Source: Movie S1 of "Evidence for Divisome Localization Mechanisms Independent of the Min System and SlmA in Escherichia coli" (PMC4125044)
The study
E. coli divides with a ring of FtsZ and partner proteins, the Z-ring. Two known systems, Min and the DNA-binding protein SlmA, inhibit Z-ring assembly at unwanted places. The authors use quantitative fluorescence imaging of slow-growing cells lacking both systems to ask whether anything else influences where the ring forms.

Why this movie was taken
It is a time lapse of ΔslmA Δmin double mutant cells (strain WD1) over one cell cycle. Green is ZipA-GFP, a Z-ring label; red is MatP-mCherry, which marks the Ter macrodomain, the chromosome region around the replication terminus; grey is phase contrast, showing the cell outline. Overlap of green and red looks yellow. It is a single overlaid panel. Cells grow under M9 minimal medium agar at 28°C, with a doubling time of about 120 min. The printed clock runs from 0 to 120 min in 16 frames, so about 8 min apart if evenly spaced. Scale bar 2 µm.

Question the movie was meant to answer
Where in the cell are the Z-ring label and the Ter label during the cell cycle, and how do their positions compare over time?

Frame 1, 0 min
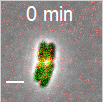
These are *E. coli* cells that build a division machine beneath the inner membrane while copying and separating one circular chromosome. FtsZ polymerises into the Z-ring, and ZipA tethers it to the membrane, so ZipA-GFP reports the ring when concentrated in a band and spare membrane-bound protein when dispersed. MatP binds matS sites across the Ter macrodomain, so MatP-mCherry reports where the last-replicated part of the chromosome lies. Normally Min keeps rings away from the poles and SlmA blocks them over the nucleoid. With both removed, the experiment asks whether ring position still follows a cue, possibly Ter itself.

The cluster appears to be two sister pairs lying side by side, at or just past division: notches at both outer ends separate neighbours, and a waist with a phase-bright gap marks the junction at the middle. Three halves are about 2.2-2.4 µm long, plausible for slow-growing newborns, but the lower right one is about 3.1 µm, so the right-hand mother probably divided off-centre. Complete separation cannot be confirmed. ZipA is mostly dispersed along the cell bodies, with some enrichment beside the junction and no clear ring within any half. MatP is strongest at the junction-facing end of all four halves, so Ter probably sits close to the new poles, where known work places it after division. The overlap there may be left over from the finishing division, so it does not show which label arrives first.

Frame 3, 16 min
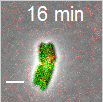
The newborn cells are probably recycling what remains of the old division machine before building a new one. ZipA's enrichment beside the junction weakens by 8 min and stays weak at 16 min, while its signal becomes more even along the cell bodies, as expected if ZipA released from a dismantled ring spreads back through the inner membrane. The brighter cell bodies need not mean more ZipA, since each frame may be scaled separately. No half shows a stable new band.

MatP also loses its tight band across the junction, but it does not leave: at both 8 and 16 min it stays strongest in the junction-facing fifth of each cell, most clearly in the right upper one. Ter therefore probably still lies at the new poles and has not yet begun to move, though the noise prevents tracking individual foci. The cluster lengthens only slightly and bends a little at the waist, consistent with slow early growth and separated or loosely attached sisters. The loss of overlap supports the earlier view that it was left over from the previous division.

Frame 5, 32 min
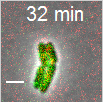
The cells are still in the growth phase before division: together they lengthen by about 10% from 16 to 32 min, as a 120-min doubling time predicts, while most ZipA stays spread through the inner membrane and no stable band crosses any cell body.

Ter is starting to leave the new poles, but not in step. At 24 min MatP is still enriched at the junction-facing ends of the right upper and lower left cells, while in the left upper cell it has begun to spread inward. By 32 min MatP is loosely centred in the left upper and lower right cells, with slightly more ZipA there too, whereas the lower left cell keeps its new-pole enrichment and the right upper cell keeps a patch near the junction. In other slow-growing *E. coli*, Ter moves from the new pole to midcell in a rapid step whose timing varies between cells (PMC10657355), which would fit, but noise could also produce part of this scatter. The signal toward the right upper cell's outer pole is too brief to assign. Overlap near the junction is not a new ring.

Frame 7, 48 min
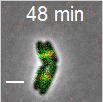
Ter has moved to the middle of the cells, and ZipA is beginning to gather there. At 40 min MatP sits near midcell in both lower cells and as a focus in the left upper cell. The lower left cell has made this move within a single interval, since its MatP was still at the new pole at 32 min. The right upper cell holds an elongated patch that condenses into a compact focus near midcell by 48 min. That patch adjoins the outer signal I called too brief to assign at 32 min, so it may have been real Ter signal.

ZipA follows unevenly. The left upper cell has a MatP focus but only a weak rise in ZipA at 40 min, then a partly overlapping ZipA band at 48 min. Its right neighbour has MatP but no ZipA gathered near midcell at 40 min, then ZipA beside the MatP focus by 48 min, reaching toward its far side. In the lower pair a ZipA spot appears beside MatP at 40 min, then broadens while staying near midcell, probably a loose early FtsZ assembly.

This order suggests that Ter can precede the ring, perhaps marking its site without Min or SlmA, but coincidence alone cannot show that it does. The poles stay free of rings, and no cell constricts yet.

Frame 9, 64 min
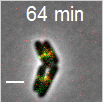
The cells are now assembling rings around Ter. The left upper cell shows it best: by 56 min ZipA marks both sides of the cell near its middle with MatP between them, and this persists at 64 min. That is how a membrane ring seen side-on would look around DNA in the cell interior, so the two labels can share a site along the cell without mixing. The inner ZipA spot touches the right neighbour, whose own ZipA now extends to its far edge beside MatP, so it probably has a ring as well.

The lower pair keeps both labels near midcell, but ZipA is patchier across each cell. The lower left cell's outer spot at 56 min weakens by 64 min, while overlap strengthens where the two cells meet. The lower right cell has ZipA across its width at 56 min, fainter on its outer side by 64 min. Since the enrichment stays at the same place along each cell, this looks more like uneven early rings than assemblies that come and go. The right upper cell's MatP focus loosens along the cell, perhaps as Ter changes shape, though no sister foci are resolved.

Dispersed ZipA fades, but MatP's background falls with it, so display scaling could explain this as well as recruitment into rings. The cells keep elongating without visible constriction.

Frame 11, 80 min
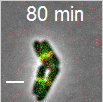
The lower left cell has now consolidated a ring. ZipA marks mainly its edges near midcell at 72 min, then crosses the whole cell width by 80 min, so the patchy early assembly seen there has probably become a continuous FtsZ-ZipA band. It forms where MatP had already gathered, although MatP is now weaker within the band, so Ter and the ring need not overlap completely. Its right neighbour keeps MatP near midcell and also carries ZipA across its width there at 72 and 80 min, a fainter and less sharp band than the left cell's but probably a ring too.

The upper left cell holds its ring, and so does its neighbour, where ZipA lies on both sides of the MatP focus. That focus looks compact again, so the loosening at 64 min was not clear Ter separation. The MatP spot near the left cell's new pole is too brief to call a segregated Ter.

Dispersed ZipA brightens again while the rings stay, so its level on screen follows display scaling more than recruitment. The cells lengthen by about another 10% from 64 to 80 min without clear constriction, so the rings are probably still maturing.

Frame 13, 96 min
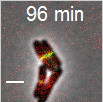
The lower left cell is beginning to constrict while the upper pair's rings sharpen. In the lower left cell the full-width band shrinks to a small ZipA-MatP spot as the cell narrows there: the neck turns slightly phase-brighter by 88 min and is about 0.5 µm wide at 96 min, against about 0.7 µm in its junction-side half. The loss of band width is therefore probably a closing ring, not one falling apart. In the upper pair ZipA narrows from broad patches into a thin, nearly continuous line across both cells by 96 min. A small brighter gap between the two cells at that line may be the first indentation, but it is shallow.

MatP loosens beside the upper rings without leaving: it adjoins both at 88 min, and by 96 min it is more scattered yet still strongest near midcell, with overlap clearest at the left cell's outer edge. Ter may be starting to separate into sister copies, but no paired foci are resolved, and MatP's background noise has risen.

The lower right cell keeps MatP strongest near midcell, while its ZipA band becomes barely visible. Its ring may have loosened, or display scaling may hide it, since dispersed ZipA also disappears. Growth continues, carrying the lower pair's outer end to the field edge.

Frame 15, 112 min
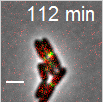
The cells now divide one after another. In the lower left cell, ZipA shrinks to a compact spot at a neck about 0.4 µm wide by 104 min. By 112 min the spot is gone and the halves bend sharply there. The ring has probably closed and come apart, though full separation is not resolved. MatP now lies in both halves of this cell and is scarce at the neck, as expected if sister Ters have parted, although one noisy frame cannot prove it.

The upper left cell's ZipA line shortens to a bright spot, then largely disperses as its junction-side half gains scattered ZipA, consistent with ring disassembly. Its neighbour's line contracts to a compact spot beside a phase-bright gap between the cells. The gap brightens strongly from 104 to 112 min, so these cells are being pinched in. The lower right cell lags: overlap on its inner side at 104 min becomes a short ZipA band across its width at 112 min, so the ring that had become barely visible there has strengthened or reformed at the same midcell site.

MatP remains near midcell in the other three cells at 112 min, as expected if Ter stays at the division site late, but noise hides whether their sister Ters have separated.

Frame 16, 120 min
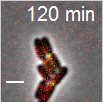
The cells are finishing division at different times, and the sisters are moving apart. The lower left cell's junction-side half pivots against its neighbours, closing the gap beside them while a deep notch separates it from the other half. That freedom of movement supports completed or nearly completed separation. In the upper left cell, ZipA stays mostly dispersed, as expected once its ring has disassembled, and a phase-bright gap remains at its midcell.

The right neighbour's ZipA remains a compact spot, now with a step in the cell's outer edge, so its ring is probably still closing. In the lower right cell, the short ZipA band tightens to a bright spot with MatP alongside. This may be the start of rapid constriction, but no clear neck is resolved.

Over the cycle, MatP reached midcell before a stable ring in several cells, and most divisions followed near there. This fits Ter as a positional cue without Min or SlmA, but testing cause requires disrupting MatP or moving Ter. The lower left cell still has MatP in both halves, but elsewhere noise hides sister Ter separation.

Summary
*E. coli* divides by assembling FtsZ into a membrane-tethered ring that directs inward wall growth, then dismantling it. Here four cells without Min or SlmA complete most of a cycle, roughly doubling in length. At 0 min ZipA and MatP overlap near the new poles, probably left over from the previous division. Through 16 min MatP stays strongest at the new poles while ZipA spreads along the membrane. Between 24 and 48 min MatP moves to near midcell, at different times in different cells, and ZipA begins collecting beside it. From 56 to 80 min all four cells carry ZipA across or beside MatP near midcell, sharpest in the upper pair and finally in the lower left cell. By 96 min the upper pair has thin ZipA lines, the lower left cell is narrowing at its ring, and MatP is looser but still strongest near midcell. From 104 min ZipA contracts to spots or disperses as cells constrict at different times. By 120 min the lower left cell, and probably the upper left one, has divided or nearly so, while the two right-hand cells still keep ZipA spots.

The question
The movie answers this partly. Both labels start near the new poles and later occupy the same region near midcell. MatP leads in the upper pair: it is focused in the left cell at 40 min, when ZipA there is only slightly raised, and it has left the right cell's new pole before any ZipA gathers near midcell; both cells have ZipA there by 48 min. In the lower cells both labels become concentrated near midcell by 40 min, so 8-min sampling cannot order them clearly. From then until constriction the two share that region, with ZipA often at the cell edges and MatP inside. Late on, MatP leaves the lower left cell's neck but remains near the other division sites. Four cells show correlation, not that Ter positions the ring.

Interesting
1. ZipA stays near midcell in the lower left cell from 40 to 80 min, but its brightest patch shifts across the cell before a full-width band appears. An early ring may be anchored along the cell while its filaments are still unevenly spread around it. I am moderately unsure, since noise and display scaling could mimic the shifts. Faster imaging of FtsZ with and without MatP, measuring assembly lifetime and position, would test it.

2. The lower right cell divides late although it starts longest, about 3.1 µm against 2.2-2.4 µm for the others. It carries ZipA across midcell at 56-80 min, almost loses it at 88-96 min, and shows a clear band again at 112 min, when the left-hand cells are already pinching off. The delay is fairly clear; whether its ring truly came apart is not, because display scaling varies. It might reflect late replication or competition for limited FtsZ. Tracking replisomes together with FtsZ levels in many cells would separate these.

3. No stable polar ring appears, although Min loss commonly permits polar division in other work. Cells lacking both systems are known to divide quite well in minimal medium (PMC4429545), so slow growth or a strong midcell cue may make polar assembly rare. Placement may still be imprecise: the right-hand pair begins with sisters of about 2.2 and 3.1 µm. Confidence is low with four cells. Counting polar rings, minicells and daughter-size ratios across growth rates, with Ter displaced or MatP deleted, would test this.

